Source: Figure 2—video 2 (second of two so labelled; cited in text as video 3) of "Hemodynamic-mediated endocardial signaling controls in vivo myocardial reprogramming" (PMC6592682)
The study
The authors use a drug-activated enzyme to kill ventricular muscle cells in larval zebrafish, then study blood flow, signalling in the heart lining and muscle, and recovery.

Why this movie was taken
It is the uninjured control for flow measurements, to be compared with ventricle-ablated hearts. Live gata1:DsRed larva, 6 days post-fertilization; red marks red blood cells. Methods also mention vmhc:mCherry-NTR (ventricular muscle) in the imaged fish. Single confocal plane, acquired at 50–100 frames per second and played at 24. Arrows are local estimates of flow velocity from PIV, averaged over matching phases of many heartbeats; their blue-to-white colours are not explained. Single panel; chambers are not labelled; no clock or scale bar.

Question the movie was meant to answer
In which direction, and how fast, does blood move through the uninjured heart at each phase of the beat?

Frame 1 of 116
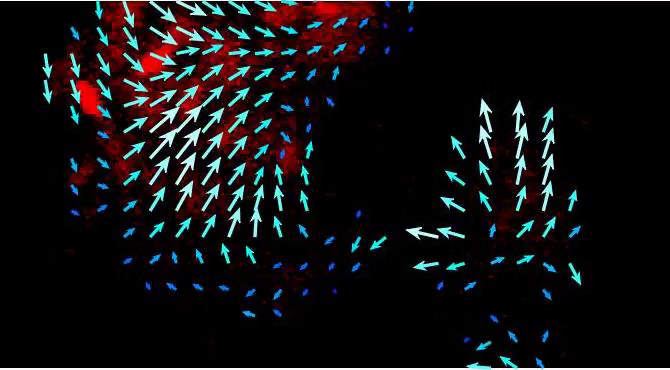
The larval zebrafish heart is a two-chambered pump. Venous blood enters the atrium, crosses the atrioventricular canal into the ventricle, and leaves through the elastic bulbus arteriosus. Atrium and ventricle contract in sequence, and mature valves normally prevent backflow (PMC2773122). The inner lining, the endocardium, is known from other larval work to respond to altered flow through Klf2a and Notch signalling (PMC10817848), so flow is a signal as well as transport. This uninjured heart sets the baseline of blood direction and speed through the beat against which hearts that have lost ventricular muscle can be judged.

At this phase, red blood cells (gata1:DsRed) are moving coherently through the larger, cell-rich compartment, probably the ventricle starting to eject. A broad diagonal stream runs from its base toward the upper corner on the side facing the other chamber, the presumed outflow. Its longest arrows lie in the interior, while those toward the lower and outer margins are short, as expected if blood slows near the wall. Arrows along the upper outer edge point inward, which fits a contracting wall. The second compartment holds less than a tenth of the labelled signal and carries a fast, fanning stream, as expected of an atrium that has just emptied and begins to refill; with so few cells, those vectors are less secure. Between the two, few vectors are recovered and they show no continuous jet. The chambers are unlabelled, so these names lean on a companion control recording with the same layout.

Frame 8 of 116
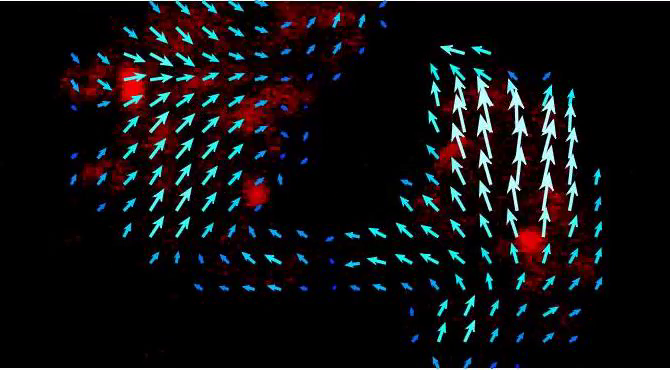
The two chambers are in opposite phases: blood flow in the presumed ventricle is slowing, though it is still ejecting, while flow strengthens and spreads in the presumed atrium. In the ventricle, streams still converge toward the same upper corner, but the arrows shorten. Bright material at the outer margin moves inward with them, and a bright cell or cluster climbs the inner side away from the base. The ventricle's share of the labelled signal falls from about nine tenths to about two thirds, so this is mid-ejection, with much of the blood still to leave. In the atrium, flow enters from below and fans over a longer, wider area, and a bright blob, probably one or more red blood cells, now moves with it, so these vectors look more secure. That supports filling from the venous side.

Weak vectors now bridge the gap toward the ventricle. Few cells are visible there and the ventricle is emptying, so tissue pulled along by its contraction is more likely than flow through the atrioventricular canal. No valve can be seen.

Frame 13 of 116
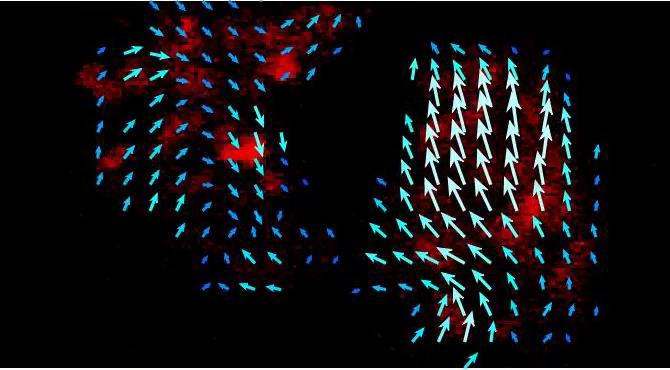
The presumed ventricle goes on emptying while the atrium keeps filling, although part of its flow pattern breaks up. The ventricle's share of the labelled signal falls from about two thirds to just under half, so ejection continues and relaxation has not begun. Blood on the outer side still moves toward the upper corner, but more slowly, while along the inner margin the vectors have turned to point away from that corner, and a bright cluster of red blood cells lies in this turned stream. Another bright cluster sits close to the presumed outflow, where short outward vectors remain. The turned stream could be a local eddy beside the main outflow, or a place where fast-moving cells are matched wrongly between images; no backward stream can be traced from the outflow.

The atrium strengthens further, with faster flow at its lower, venous end and throughout its interior, supporting its identity as the filling chamber. The vectors that bridged the gap are now interrupted and hold few cells, so the canal is probably closed, though its valve is not visible.

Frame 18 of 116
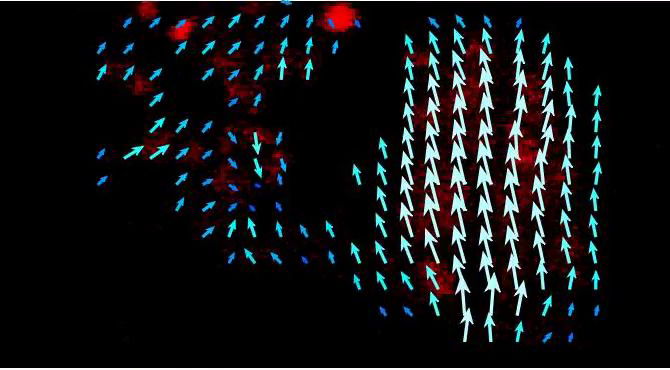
The presumed ventricle is close to the end of emptying: its red blood cell signal thins out to about a third of the labelled total, and most remaining vectors again point weakly toward the upper corner, the presumed outflow. The opposing stream along the inner margin strengthens briefly, then shrinks to a few arrows in mid-chamber. Meanwhile a bright spot, probably one cell or a small cluster, appears step by step nearer that corner and reaches its edge, and a second one appears higher along the inner side although the arrows beside it point down. If these are the same cells throughout, blood kept moving outward, so the reversed arrows more likely mark a small eddy or wrongly matched cells than blood returning to the chamber.

The presumed atrium is still filling strongly. Its fanning inflow becomes a broad, nearly parallel stream extending from the venous end to both side margins, and slows only near the far roof. The side branch toward the gap also turns along this stream, so blood is probably not yet crossing the atrioventricular canal. Such uniform motion could include some movement of the chamber wall.

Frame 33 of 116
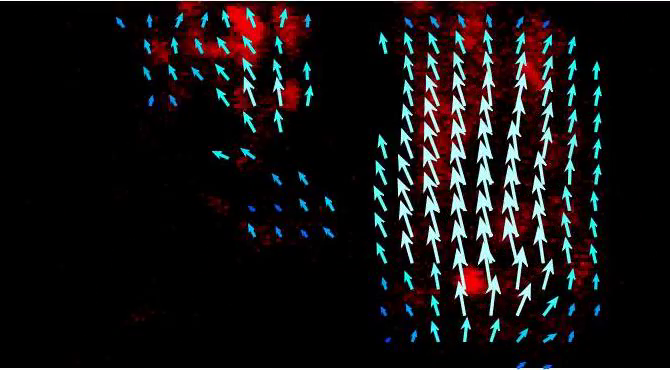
The presumed ventricle is near its smallest, with little blood left to eject. Its share of the labelled signal stays at about a third or less, and its outer and lower parts lose both cells and vectors, as expected if the wall has shortened inward. A burst of red blood cells in mid-chamber coincides with brightening of the whole field, so it does not show refilling. The downward stream along the inner margin disappears. The arrows swing from diagonal to nearly parallel and lengthen into a narrow stream along the inner side, which looks like a late push. Yet by the end the bright cells in that stream are creeping by less than about one cell width between successive images and are gathering along the upper edge, so the long arrows probably overstate the flow. This fits a contracted chamber holding its remaining blood near the outflow, with little further ejection. Filling from outside the plane cannot be excluded.

The presumed atrium goes on filling: a bright cell or cluster enters at its venous end and moves inward with the arrows. Only weak, short vectors lie between the chambers, so no atrioventricular jet is visible yet.

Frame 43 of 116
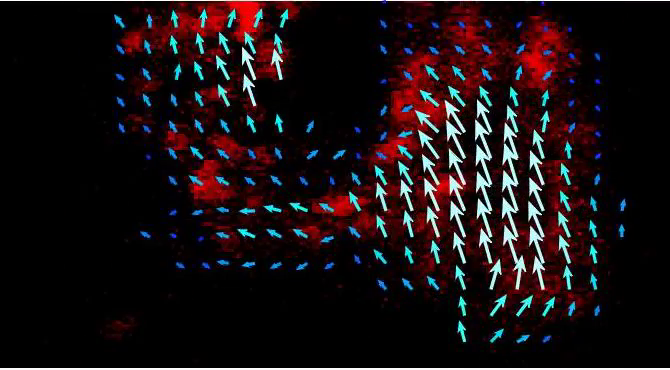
The atrium begins delivering blood to the ventricle, the clearest evidence so far of flow through the atrioventricular canal. Scattered vectors between the chambers join into a continuous stream, and a diffuse red blood cell cluster beside the atrium's inner margin next appears in the gap. Bright material then lies inside the ventricle, with more cells still in the passage. This direction strengthens the chamber assignments and implies an open valve, though no leaflets are visible.

Atrial flow slows first near the roof, where cells gather, while mid-chamber blood stays fast and tilts toward the canal. The moving region also withdraws from the venous end, so atrial contraction may be starting, but wall shortening cannot be measured here.

Before the transfer, the ventricle's remaining red blood cells stay almost still beside the presumed outflow even though the arrows there remain upright and long, so ejection is over and those arrows do not report moving blood reliably. Once cells arrive, ventricular flow spreads slowly through the newly filling lower part, and the upper arrows dip and then lengthen again. Incoming blood turning upward or wall motion could explain this last change.

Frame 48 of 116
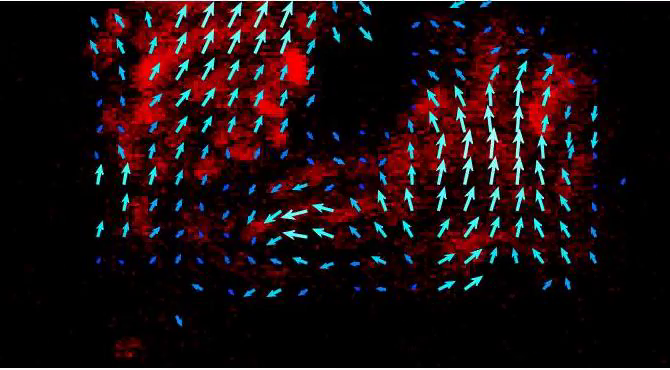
The ventricle is now clearly filling. Its red blood cell signal rises sharply and spreads outward, so the upward vectors left unsettled earlier are more likely incoming blood turning up the chamber than ejection. A large cluster just inside the ventricle shifts up along the outer side, and more clusters then appear above it. The stream from the canal quickens at the ventricular mouth, then breaks into short, diverging arrows, as expected when a narrow inflow meets a wider, relaxing chamber. Flow above swings toward the inner side and becomes broad and even, with new upward vectors along the outer margin. Some cells could also enter from outside the plane.

The atrium is emptying. Its flow withdraws from the venous end, where arrows from both sides angle inward, and its red blood cells leave the roof and shift toward the canal level, which supports contraction from both ends. Many atrial arrows still point to the roof, opposite to this shift of the cells, so they are a poor guide to blood direction in this phase. Weak downward vectors along the far margin agree better with the cells.

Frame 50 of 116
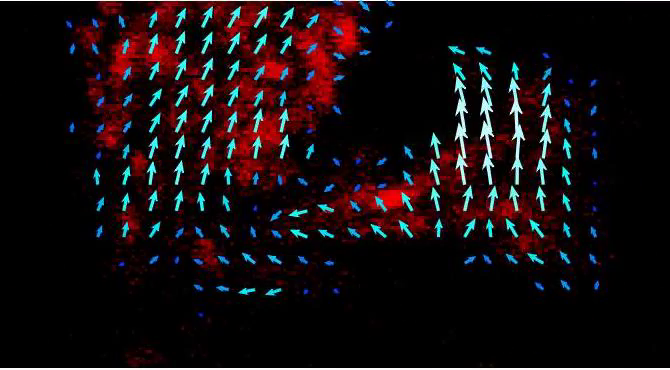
The ventricle keeps filling, and blood now turns upward almost as soon as it leaves the canal. Its lower half, where arrows were short and diverging, now carries an ordered upward stream. Red signal advances along the inner margin and toward the presumed outflow corner, into space that was dark, where weak vectors point outward. This fits a relaxing chamber widening as it fills. The advancing edge could be red blood cells, labelled ventricular muscle or both, so early outflow cannot be excluded.

The atrium has lost much of its red blood cell signal, especially near the roof, while a bright cluster sits in the passage to the canal, supporting continued emptying. The cells that remain lie nearer the canal level than before. The canal stream persists, but its arrows shorten at the ventricular mouth, so transfer may be easing. Upper mid-atrial arrows lengthen toward the roof just as cells clear from there, so they probably do not show blood moving to the roof; wall motion or failed tracking among few cells is more likely. The downward flow at the far margin has gone.

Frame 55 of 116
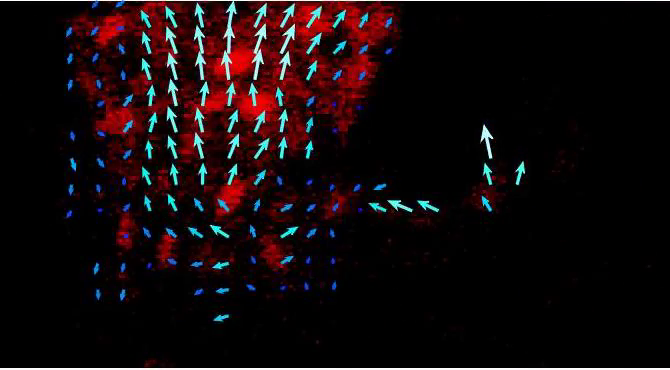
The atrium has nearly finished emptying, and the ventricle is close to full. Red blood cells have almost vanished from the atrium, and its recovered flow has shrunk from a broad field to a few arrows near the canal side. The bright cluster in the passage advanced to the ventricular mouth and can no longer be picked out there, leaving a short remnant of the canal stream. This fits late atrial contraction pushing its last blood across; loss of cells from the plane is probably minor, since a control recording projected through the heart empties in the same way. The remaining fast roofward atrial arrows lie where almost no cells remain, so wall motion or failed tracking may explain them.

Ventricular blood quickens up mid-chamber and splays toward both upper sides, while weak downward vectors appear along the outer margin, probably a return eddy or the wall moving outward. Near the base, flow diverges, perhaps fed from outside the plane. Arrows at the presumed outflow corner have swung upward, but with inflow just ending, they do not yet establish ejection.

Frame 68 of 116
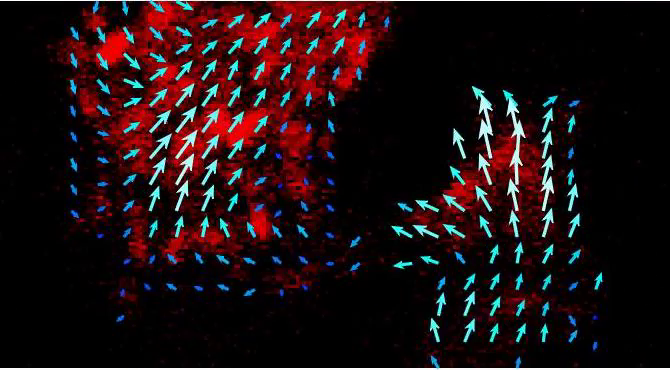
The heart passes from end-filling, through a brief near-standstill, into a new beat. Ventricular flow first fades, and bright red blood cell clusters barely move while the atrium is almost empty. This pause fits a full ventricle just before ejection, and suggests the upward arrows near the outflow corner in my last note were not yet ejection.

Flow then restarts low on the outer side, quickens diagonally and points toward the presumed outflow. Vectors along the upper outer margin turn inward, as expected if the contracting wall squeezes blood toward the exit. The pattern closely resembles the first frame, one beat earlier. The file repeats each image two or three times, so that beat holds about 27 new images, or roughly 0.27–0.54 s at the stated acquisition rate.

The atrium refills almost at once: vectors appear at its venous end, and a fast roofward stream widens as red blood cells return. A branch bends toward the canal, but no bright cells or continuous stream bridge the gap, so the valve is probably closed, though not visible.

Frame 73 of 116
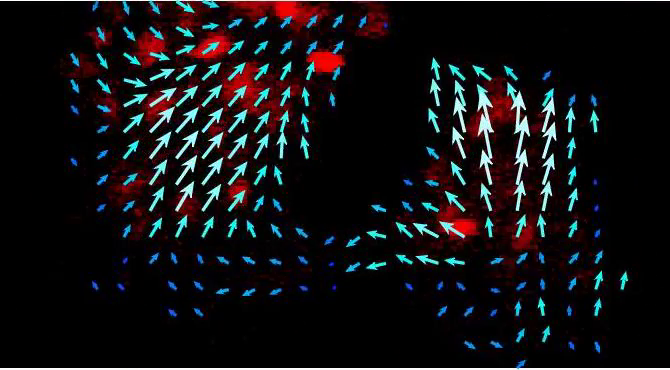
The ventricle is now in full ejection. The fast diagonal flow that began low on the outer side has spread across the chamber to the inner margin, where arrows had been short and disordered. Red blood cell signal thins sharply and the lower inner part goes dark, which fits the wall shortening inward and driving blood out; the filling atrium dims at the same moment, however, so part of this drop is a field-wide change in brightness. The ventricle's share of the signal falls more modestly, from about four fifths to two thirds. A bright cell or cluster along the inner margin lies much nearer the presumed outflow corner by the end, probably the same one carried about three cell widths in one new image. Arrows beside that corner have begun to shorten, so peak outflow may be passing there.

The atrium keeps filling: fast flow reaches farther toward the roof and the ventricular side, as if the chamber is expanding, while inflow at the venous end weakens. Its side branch now almost joins the ventricular base, and a bright cell sits near the atrial mouth of the canal. The gap itself holds no visible cells, so those vectors more likely reflect tissue pulled toward the contracting ventricle than an open canal. None indicates backflow into the atrium.

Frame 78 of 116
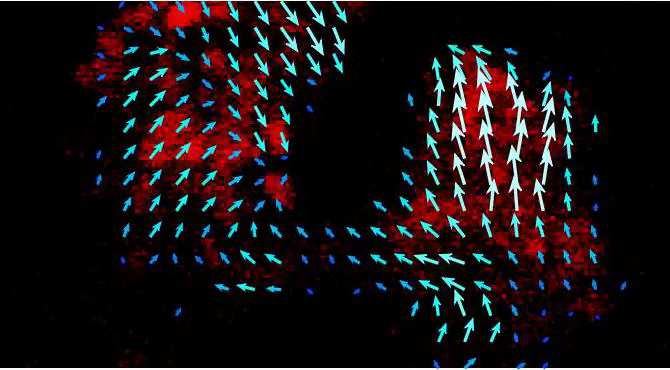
The ventricle is still ejecting, although the arrows near its outflow turn back into the chamber. Its share of the labelled signal keeps falling, from about two thirds toward one half, and the outer half still streams outward. The reversed arrows begin along the upper edge, then spread down the inner margin to mid-chamber, where they meet the slowing diagonal stream in a zone of short vectors, beside which red blood cell clusters now sit. The longest reversed arrows lie nearest the presumed outflow, so a brief return from the bulbus is possible, but no cell can be traced moving back with them. In the previous beat the arrows at this corner still pointed outward at the matching phase, so the reversal there is not a constant feature of the beat. An eddy, recoil of labelled muscle or wrongly matched cells would explain it as well.

The atrium keeps filling, with red blood cells spreading to its roof and through its base. Weak vectors now span the gap, but almost no cells occupy it, so canal opening is not established.

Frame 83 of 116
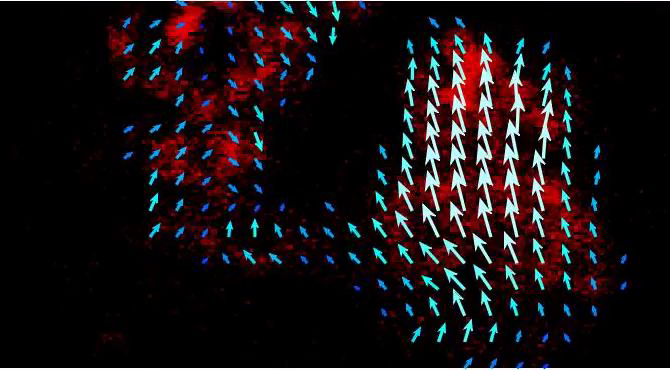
The ventricle is winding down its ejection while the atrium continues to fill. Forward flow slows along the ventricle's outer side, and the lower outer margin of the moving region withdraws inward, which fits a chamber still shortening rather than relaxing; its share of the labelled signal drops from about half to two fifths. The reversed stream near the presumed outflow holds briefly, then shortens and breaks up, as the smaller one did at this phase of the previous beat. Two red blood cell clusters along the inner margin are followed by two nearer the outflow corner. If they are the same cells, they moved outward by about two cell widths against the arrows, so return from the bulbus is unlikely and the reversed vectors are doubtful; fresh cells arriving from the outflow would look similar.

In the atrium, flow that had bent sideways at the base swings toward the roof, forming a broad, nearly parallel stream, and red blood cells collect near the roof. The vectors across the gap break and only partly return, with few cells there, so the canal is probably still closed.

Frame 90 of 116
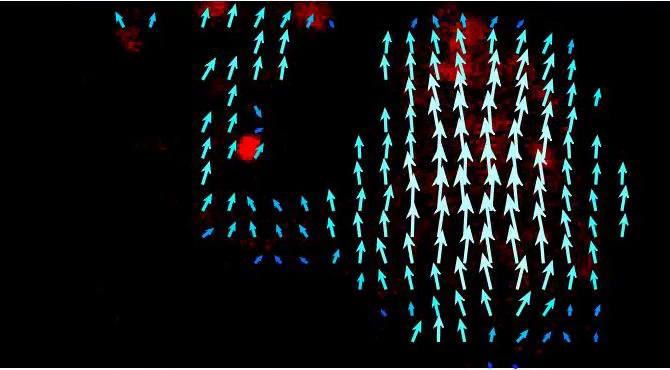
The ventricle is squeezing out its last blood, while the atrium fills as one broad, nearly uniform stream. Near the presumed outflow, the reversed flow gives way first at the upper edge, leaving only a few short backward arrows mid-chamber. The stream then straightens and quickens toward the upper edge, and red blood cells condense into a narrow column along the inner side, as expected if the outer wall is still shortening inward. Forward flow resumes without any sign that the chamber has widened, which argues against ventricular relaxation as the cause of the reversal. One bright cell or cluster remains at the inner margin, but fluorescence, including background, drops across both chambers, so emptying is probably overstated; the ventricle still falls to about a quarter of the labelled total.

Atrial flow extends to both side margins, where few cells lie, so the expanding wall probably contributes. Arrows in the gap swing from crossing toward the ventricle to running alongside the atrial stream, favouring tissue motion over blood passing through an open canal.

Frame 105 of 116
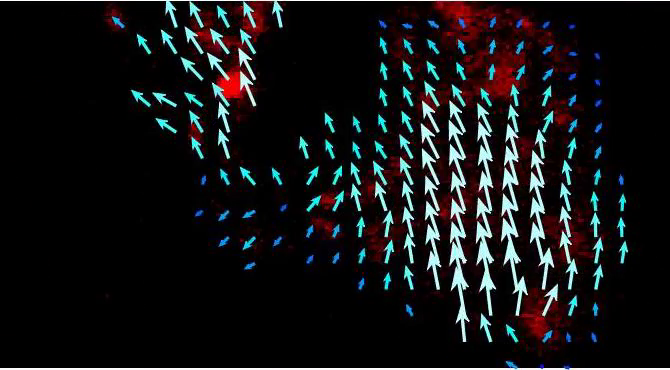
The ventricle stays contracted and nearly empty, with its last blood moving slowly toward the outflow. Its share of the labelled signal is level at about a quarter to a third, so little more leaves it. The reversed arrows disappear, and long arrows then appear abruptly in a short stream beside the upper edge and withdraw from the base. The bright cluster there advances by less than one cell width between successive images at first, then hardly moves while the arrows are longest, so the arrows exaggerate the flow, and wall motion or failed tracking may contribute. The stream later splays toward the outer side. As in the previous beat, this looks like the contracted ventricle holding its residual blood before refilling.

The atrium nears full: flow slows at the roof, where red blood cells spread, while a fresh cluster enters at the venous end and the fastest flow shifts lower and tilts toward the ventricle. Cells now reach its canal side, but arrows there still point back into the atrium, while weak ones at the ventricular base point inward. This split suggests the canal is about to open, or tissue there is pulling apart; no continuous stream crosses yet.

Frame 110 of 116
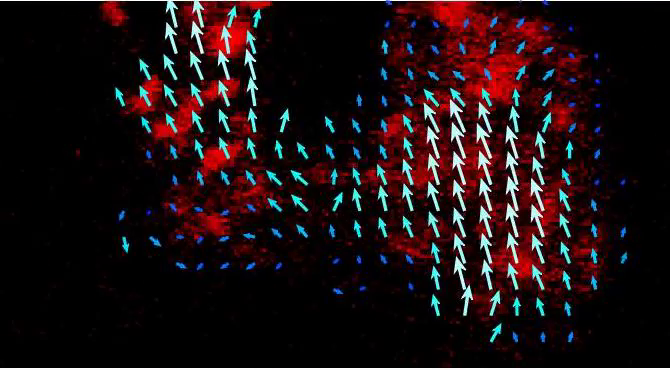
Blood starts crossing the atrioventricular canal again, so the ventricle begins to fill. The gap arrows that pointed back into the atrium turn toward the ventricle and join into a continuous stream. A faint red blood cell cluster at the atrial mouth disappears as cells appear at the ventricular base, and by the end several clusters occupy the lower and middle ventricle, with weak signal in the passage. This supports the earlier suspicion that the canal was about to open. Fluorescence rises everywhere, background included, so the amount of filling is probably overstated.

Atrial flow slows at the roof and margins and retreats from the venous end, consistent with early contraction. In the ventricle, low, short, scattered arrows mark the inflow spreading out, while the fast upper stream persists. The bright cluster that hardly advanced before now moves with it toward the outflow. Incoming blood pushing upward is the likelier cause, because the ventricle had already stopped emptying; a little residual outflow remains possible. The cells confirm a second transfer without relying on the arrows.

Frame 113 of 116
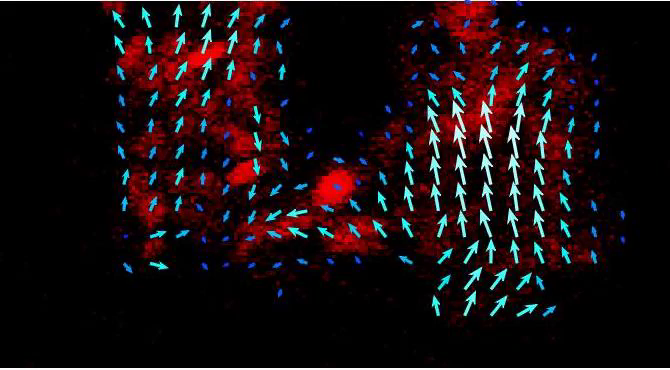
The ventricle is now filling strongly through the canal, and its incoming blood begins to turn over inside the chamber. A large red blood cell cluster occupies the canal beside a continuous stream that enters low in the ventricle, better evidence of an open valve than the faint cells of the last note. Ventricular signal spreads toward both margins, as expected if the wall relaxes.

The fast stream toward the presumed outflow has shortened, and the remaining upward flow on the outer side is probably incoming blood. Along the inner margin, arrows have reversed toward the base, where they meet the canal stream. This pattern suggests a recirculating eddy beside the inflow, though outward recoil of the relaxing wall, brief return from the outflow or wrongly matched cells could also contribute.

The atrium is emptying: blood near the canal heads for the ventricle, and the cell mass in its upper half sits lower than before. Mid-chamber arrows still run fast toward the roof, so they probably do not follow the blood here. Flow at the venous end weakens and swings toward the far margin, without clear backflow into the vein.

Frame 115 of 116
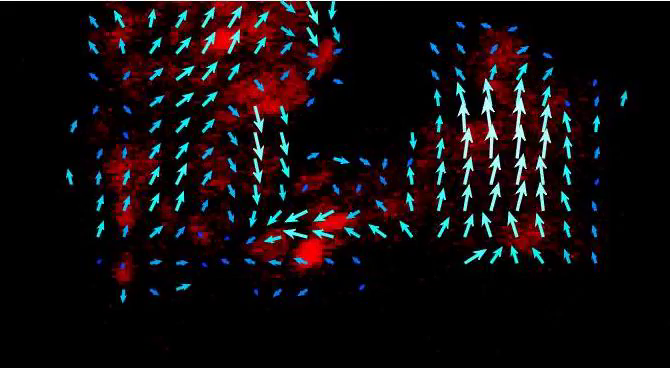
The ventricle is in rapid filling, and the arrows suggest that its incoming blood circulates as one loop. The canal stream lengthens and quickens at the ventricular mouth, where two bright red blood cells or clusters now lie, which strengthens the case for an open valve. The arrows climb the middle and outer side, bend toward the inner margin, then run down it with greater length than before to rejoin the inflow. Cells and vectors also reach farther toward both margins, as expected if the relaxing wall moves outward.

New vectors at the presumed outflow corner point into the chamber, so brief return from the bulbus is possible, but wall recoil would look similar. A large cluster sits at the head of the downward stream without being traceable to its source, so the loop rests on arrows alone.

The atrium draws in at its venous end and roof, where red blood cells clear, and loses about half its signal, supporting contraction toward the canal. The fast mid-chamber arrows that still run roofward oppose this withdrawal of cells, so they are more likely wall motion or failed tracking than blood.

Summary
The larval heart is a two-chambered pump whose chambers fill and empty in alternation. About 1.7 beats are shown, each lasting roughly 67 frames. The file repeats every image two or three times, so a beat holds about 27 different images (0.27–0.54 s at 50–100 frames per second). Chamber names come from flow direction and from a control recording with the same layout and the same beat length.

From frame 1 to about 18, the ventricle ejects toward the presumed outflow while the atrium fills from its venous end; the ventricle's share of the labelled signal falls from about nine tenths to a third. It then stays small until about frame 40, its last cells nearly still although arrows there remain long, while the atrium tops up. At 40–43, red blood cells appear in the atrioventricular canal, and by 48–55 they fill the ventricle as the atrium empties. Ventricular flow nearly stops before ejection restarts around 65–68, closely resembling frame 1.

The sequence repeats: ejection from 68 to about 88, a small, nearly still ventricle from 90 to 105, and a second transfer through the canal at 108–115. Alternating contraction, with valves that cannot be seen here, probably keeps transport one-way.

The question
The movie answers direction fairly well and speed only partly. Blood runs from the venous end through the atrium and canal to the ventricle, then toward the presumed outflow. Frames 1–18 and 68–88 show ejection with atrial filling; 40–55 and 108–115 show transfer, supported by cells in the canal. No sustained backflow into the atrium is seen, unlike the ablated heart's movie, where arrows sweep from ventricle to atrium.

Relative speed changes with phase: cells leave the ventricle fastest in early ejection (about three cell widths between images near frame 70) and almost stop around 33–38, 58–63 and 100–105. Absolute speed cannot be given without a scale bar, exact frame rate or arrow key. Arrows and cells disagree in places: during atrial emptying, arrows point to the roof while cells leave it. The arrows also differ between the two beats, so they are not exact repeats of one averaged cycle. One plane, changing brightness and possible wall motion limit them further. The match to the labelled control recording supports control status, although the video number stays uncertain.

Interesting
1. Reversed arrows appear in the ventricle during ejection in both beats (frames 13–18 and 75–83), but at the outflow corner only in the second. Bright cells seemed to move outward against them both times, so an eddy or tracking error is likelier than return from the bulbus. Confidence is low to moderate. Faster imaging of single cells with separately labelled outflow-valve leaflets would decide.

2. Incoming ventricular blood seems to form a loop at frames 113–115, descending along the inner margin to rejoin the canal stream. This could preserve momentum or give the endocardium locally different shear. Confidence is low, since only arrows show it and frame 48 had no clear equivalent. Volumetric flow imaging over many beats, alongside a shear-responsive endocardial reporter, would test it.

3. The atrium gains about three quarters of its signal while the ventricle is emptying in the control recording, and the rest while the ventricle stays small. The contracting ventricle may help expand the atrium, with venous pressure completing the fill. The timing is moderately secure; the mechanism is a guess. Tracking labelled walls and the canal, then pausing ventricular contraction optogenetically while the atrium beats, would test whether filling falls.

